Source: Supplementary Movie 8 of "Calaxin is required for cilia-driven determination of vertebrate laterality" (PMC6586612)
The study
Calaxin (gene Efcab1) is a calcium-binding protein associated with ciliary dynein. The authors knock the gene out in mice and zebrafish and test what its loss does to the structure and motility of cilia and sperm flagella, and to body laterality.

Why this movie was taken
It is one of a pair (Movies 7 and 8) of high-speed films used to trace the beating of individual cilia in mouse trachea. Small pieces of opened trachea were kept in culture medium, and fluorescent beads attached at or near the tips of cilia were filmed and traced. Bright spots are beads; the cilia themselves are not labelled. Other beads may be free or out of focus. The genotype is not printed; from the order of the pair this is probably Efcab1-/- (knockout), with Movie 7 the control. Single grey-scale panel. Bead recordings for fluid flow were made at 200 frames per second; the rate for this file is not stated. There is a scale bar, but its length is not given.

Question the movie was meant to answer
How do beads attached to tracheal cilium tips move over time, in path, speed and rhythm?

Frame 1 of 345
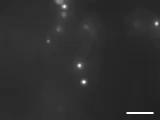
The tissue is the lining of mouse trachea, where multiciliated cells carry dense tufts of motile cilia among secretory cells. Each cilium is built on a 9+2 microtubule axoneme. ATP-driven dynein arms slide neighbouring doublets, and structural restraints turn that sliding into bending. Normally a fast, extended effective stroke alternates with a slower, curled recovery stroke, typically around ten or more times per second in mouse airway, and this asymmetry drives mucus in one direction. Outer-arm dyneins largely set beat speed and frequency. Calaxin is a calcium-binding protein associated with them, so its loss could alter the path, speed or rhythm of the stroke without stopping the cilium. This piece is probably Efcab1-/-, though the genotype is not marked.

The cilia are unlabelled, so a bead stuck to a tip must report for its cilium. Several compact beads lie in focus, including two near each other that look suited to tracing, while fainter, blurred ones probably sit at other depths. The bright beads are round rather than streaked, so they moved little during this exposure. That fits a short exposure, a pause between strokes, or no beating. Only repeated, bounded back-and-forth travel will separate cilium-borne beads from drifting or immobile ones.

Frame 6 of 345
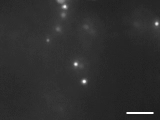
The cilium carrying the upper bead of the close pair has probably left a turning point and begun a stroke. Its bead is almost still at first, then gains speed, covering more ground with each frame and ending about one-seventh of a scale bar away, toward the chain of dimmer beads. A smooth build-up in one direction fits dynein-driven sliding being converted into a growing bend, and looks unlike Brownian jitter. Compression of the opening frames could exaggerate the initial pause. The dim spot left behind is probably a second, out-of-focus bead, now uncovered.

The lower bead of the pair barely shifts, so a shared current or tissue drift is an unlikely cause. It may sit on a cilium in another phase, on an immotile one, or on the cell surface. The small bead nearest the pair in that dim chain moves slightly, while the far bead stays put.

Without a return, neither beating nor stroke type (effective or recovery) can be assigned, and no calaxin-related defect can be inferred.

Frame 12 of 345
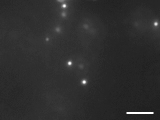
The cilium carrying the upper bead has completed most or all of a one-way sweep and is reaching the opposite turning point. Its bead keeps an almost steady speed until frame 9, slows over the next two frames and is nearly stationary by frame 12, about a fifth of a scale bar farther on. Counting the earlier movement, the sweep spans over a third of a bar. Acceleration, cruise and braking fit an active bend approaching its limit, probably as elastic resistance builds and dynein activity switches between opposing doublets. Any reversal is still too small to trust.

The dim neighbour stays behind, supporting its being a separate bead. As the sweep ends, the small chain bead and the far bead begin slight shifts in different directions, while the lower bead barely moves. Uniform drift therefore cannot explain the sweep; these small shifts could be slow strokes, passive tugging or local flow.

At 200 frames per second, which is unconfirmed here, this sweep would take roughly 50 ms.

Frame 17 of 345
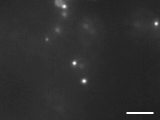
The cilium carrying the upper bead of the pair has reversed and is bending back, now the best evidence here for active beating. Its bead leaves the turning point without a visible pause and returns at a nearly constant pace, covering about a sixth of a scale bar, roughly half the outward sweep. Underneath, dynein activity has probably switched to the opposing doublets, with elastic recoil helping.

The return so far runs at only a little over half the fastest outward speed and has no burst. That hints that the outward sweep was the effective stroke and this is recovery, but one incomplete cycle cannot settle it or show a calaxin-related defect.

The lower bead creeps a small distance in a different direction, and the small chain bead hardly moves, so shared flow does not explain the return. A large blurred body slides in beside the topmost bead; it may be a clump borne by cilia or carried by fluid.

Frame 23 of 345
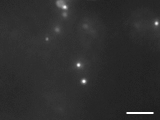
The cilium carrying the upper bead of the pair is finishing its return bend and braking toward the turning point where its outward sweep began. Its bead travels about another sixth of a scale bar, fairly steadily through frame 20 and more slowly by frame 23, when it nearly merges with the dim neighbour it first uncovered. Such bounded travel strengthens the case for a tethered, beating cilium over a drifting bead. Bending resistance and fading dynein drive probably slow it, as on the outward sweep.

The return has now lasted about 12 frames, against roughly 8–10 for the outward sweep, whose exact start is hidden by the near-still opening frames, and it peaked at little more than half the outward speed. This fits an outward effective stroke and a slower recovery, but one cycle leaves the assignment tentative. At an unconfirmed 200 frames per second, this near-complete cycle implies 8–9 Hz, too uncertain to call a calaxin-related slowing.

The topmost bead, its neighbour and the blurred clump shift slightly in similar directions, perhaps sharing a ciliary tuft, mucus or local flow. The lower and far beads barely move.

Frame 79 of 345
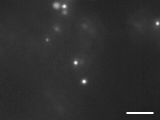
The cilium carrying the upper bead of the pair keeps a 22–23 frame rhythm for two more cycles, then slows abruptly. Its bead sweeps outward from about frame 24 to 34 and again from 46 to 57, while its reach falls from just over a third of a scale bar to a little over a quarter. The next return starts normally, is fastest near frame 64, then crawls to a turning point near frame 76, taking about 19 frames where earlier returns took 12–13. The fault is therefore in completing the return bend or triggering the next switch; weakened dynein drive, bead load or tangling could each do this. By frame 79 a new outward sweep has begun on a clearly different line, so this cycle is an open loop.

The blurred clump traces a bounded loop about every 20 frames, making ciliary transport likelier than free flow. It drifts slowly back behind the topmost bead between about frames 57 and 69, then moves quickly away by 73. Its fast direction roughly matches the upper bead's outward sweep, tentatively supporting a shared effective-stroke direction, and its rhythm does not slow with that cilium.

The lower bead shifts crosswise by about a twentieth of a scale bar, roughly once per cycle of its neighbour, from a tug or a weak beat of its own. Without the control, none of this can be assigned to calaxin loss.

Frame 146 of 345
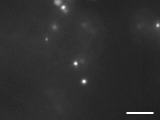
The cilium carrying the upper bead of the pair keeps beating, but the slow rhythm lasts for two more cycles. Its outward sweeps pass mid-stroke near frames 80, 107 and 134, about 27 frames apart (some 7.4 Hz at the unconfirmed 200 frames per second), against 22–23 at the start. Reach stays short, near a quarter of a scale bar. First the return is prolonged: after the outward limit near frame 85 the bead crawls until about 97 before bending back, and the outward and return paths lie clearly apart, the widest loop so far. Later the tip lingers near the inner limit until frame 129, sweeps outward by frame 139 and returns a little more slowly along nearly the same line. The delay can thus fall at either turning point, as if the switch between opposing doublets were unreliable, though bead load or tangling could also hold the tip.

The blurred clump continues at about 20–21 frames per loop. It turns about 10 frames after the upper bead near frame 95, almost with it at 116 and slightly before it at 136, so the apparent synchrony is two rhythms sliding past each other. The slowing is therefore confined to this cilium and is not a change in the whole tissue.

The lower bead makes small crosswise excursions, perhaps tugged passively or riding a weakly moving cilium. Attributing reach or timing to calaxin loss requires the control.

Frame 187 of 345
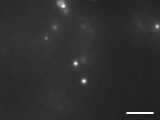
The cilium carrying the upper bead of the pair recovers its faster rhythm and its reach. Its bead passes the same point on return strokes near frames 145, 165 and 186, periods of 20–21 frames (9–10 Hz if the rate is 200 frames per second). Reach is still a little over a quarter of a scale bar on the first outward sweep, then again just over a third, as at the start, so the slow, short strokes were a temporary episode and not progressive failure.

Its outward sweep, from about frame 172 to 180, peaks roughly one and a half times faster than the return. This strengthens the case for an outward effective stroke, probably driven by one set of doublets before dynein activity switches. The two paths again nearly overlap, arguing against a wide open loop in this view.

The blurred clump turns with the upper bead near frame 159 but about three frames before it near 177, as expected if the two cilia keep slightly different rhythms. The lower bead makes a tiny crosswise shift near the outward limit, from passive tugging, flow or a weak beat. No calaxin-specific defect can be identified from this alone.

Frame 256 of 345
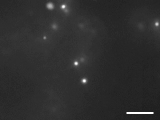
The cilium carrying the upper bead of the pair still beats with its recovered rhythm and reach, so neither is running down. Its bead sweeps outward between about frames 239 and 249 over just over a third of a scale bar, then returns more slowly. Cycles through this interval last 22–24 frames (about 9 Hz at the unconfirmed 200 frames per second). Outward and return paths separate slightly and on the same side each cycle, suggesting a narrow loop.

The small chain bead leaves its earlier neighbourhood from about frame 215 and creeps roughly a tenth of a scale bar, largely in the upper bead's outward direction, with one brief sideways excursion near frames 240–256. Because the excursion does not repeat, slow carriage by mucus or flow is likelier than a stroke of its own. The lower bead again shifts crosswise near the outward limit and returns by frame 256, either tugged by its neighbour's beat or weakly beating itself.

The blurred clump makes fast moves near frames 229–235 and 251–255. The second falls during the upper bead's return, so the two cilia are now well out of phase. After each move its loop lies farther from the topmost bead, as if its load had slipped or its tether shifted. Without the control, this cannot be attributed to calaxin loss.

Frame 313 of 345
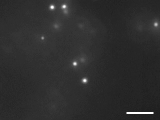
The cilium carrying the upper bead of the pair still beats at nearly its earlier rhythm, but its reach is shrinking again. Its bead reaches the outward limit near frame 295, returns fastest around frames 299–302, turns near 307–308 and is sweeping out again by 313. Outward sweeps are about 23 frames apart (roughly 9 Hz at the unconfirmed 200 frames per second), so any slowing is too small to trust. Reach falls from just over a third of a scale bar in the sweep ending near frame 271 to just under a third, with a lower outward speed, so amplitude can weaken without a clear change in frequency. The outward path lies slightly to one side of the return, supporting the narrow loop.

The blurred "clump" is better read as a single bead: it is now sharp while the other beads' focus is little changed, so its cilium or load has probably shifted in depth. It also stays farther from the topmost bead than before. Its small loop here runs nearly in phase with the upper bead, unlike at frame 256, as a difference in rhythm would produce.

The lower bead shifts slightly near both turning points, so a neighbour's tug or faint beating of its own remains possible. None of this shows a calaxin-specific defect without the control.

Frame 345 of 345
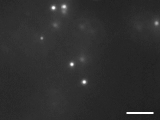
The cilium carrying the upper bead of the pair is still beating at the end, with a period of about 22 frames (roughly 9 Hz if filmed at 200 frames per second). Its bead finishes a return near frames 329–331, accelerates outward between 334 and 339, brakes near 341 and has reversed by 345. Reach is smaller, between a fifth and a quarter of a scale bar, and outward speed is only modestly above return speed, so an outward effective stroke remains likely but unproven. The paths do not keep to consistent sides in this last stretch, so the narrow loop seen earlier is not a fixed feature of the stroke in this view.

The formerly blurred bead beside the topmost one also sweeps quickly at 334–337 but turns about three frames earlier, after turning together with the upper bead near 317. The two cilia are again sliding out of phase, as expected if each keeps its own rhythm.

The lower bead keeps making crosswise shifts of about a twentieth of a scale bar; they are rhythmic but too small to show a stroke.

If this is Efcab1-/-, calaxin is not essential for rhythmic dynein-driven beating here; subtler defects require the control.

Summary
A tracheal multiciliated cell bends each motile cilium by sliding axonemal doublets with dynein. Work in zebrafish sperm places calaxin in the complex that docks outer-arm dynein, and its loss there removes only part of the outer arms (PMC10139691). The upper bead of the close pair reports one cilium, which beats from frame 1 to 345: fifteen outward sweeps, on average 23.5 frames apart (about 8.5 Hz if filmed at 200 frames per second).

The cilium cycles every 22–23 frames at first, takes 27–28 frames for three cycles between about frames 52 and 134, about 20 for one, then 22–24 to the end. Reach starts just over a third of a scale bar, stays near a quarter to 0.3 from about frame 46 to 160, recovers to over a third until about 280, and falls to under a quarter by the end. The slow episode is temporary; the late loss of reach comes without slowing.

A second bead, beside the topmost one and about two scale bars away, cycles every 20 frames throughout. The lower bead shifts crosswise by only about a twentieth of a bar, roughly once per cycle. Alternating dynein activity on opposing doublets is inferred.

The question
The tip moves back and forth along a short, nearly straight path. Outward sweeps last about 10 frames and returns 13–14, with outward peak speed about one and a half times the return, so outward is the likely effective stroke. In most cycles the return is slightly offset to the same side, giving a narrow loop; it opens widely and reverses once, around frames 76–103, and is indistinct in several short-reach cycles.

In Movie 7, the likely control, one well-traced bead cycles every 15–16 frames with far less variation, reaches about 0.56 of a scale bar and follows a wider loop in the same sense every cycle. If frame rates and bars match, this movie's cilium is slower (about 8.5 against 13 Hz), shorter in reach and less regular. This fits weakened outer-arm drive and altered waveform, but it is one cilium per film, viewing angle and bead load may differ, and neither genotype is marked.

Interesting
1. The cilium slows for about three cycles, lingering near the inner limit at frames 65–76 and the outer limit at 85–97, then recovers, while the second bead keeps its 20-frame rhythm. The cause is therefore probably local to this cilium: unstable dynein switching, bead load or tangling. The slowing is clear, its cause is not. Compare cycle-to-cycle variability in many control and knockout cilia, with smaller beads and with calcium imaging.

2. The small chain bead creeps about a quarter of a scale bar by frame 345, mostly after frame 215 and roughly along the outward sweep, while the lower, topmost and far beads show almost no net displacement. It may be carried by mucus or net ciliary flow, which would support the effective-stroke direction. I am confident of the creep and unsure of its cause. Track free beads, then repeat after washing off mucus or stopping the cilia.

3. The two beating cilia keep different rhythms, 20 and about 23.5 frames, so they drift through phase, turning together near frames 57, 116, 159, 295 and 317 and not near 226 or 249. Their coupling is evidently too weak to lock them at this distance. In Volvox flagella held apart, synchrony is likewise lost as separation grows (PMC4113993). Whether calaxin loss weakens coupling or widens the spread of natural rhythms is open. Measure period and phase against separation in both genotypes, and at raised viscosity.

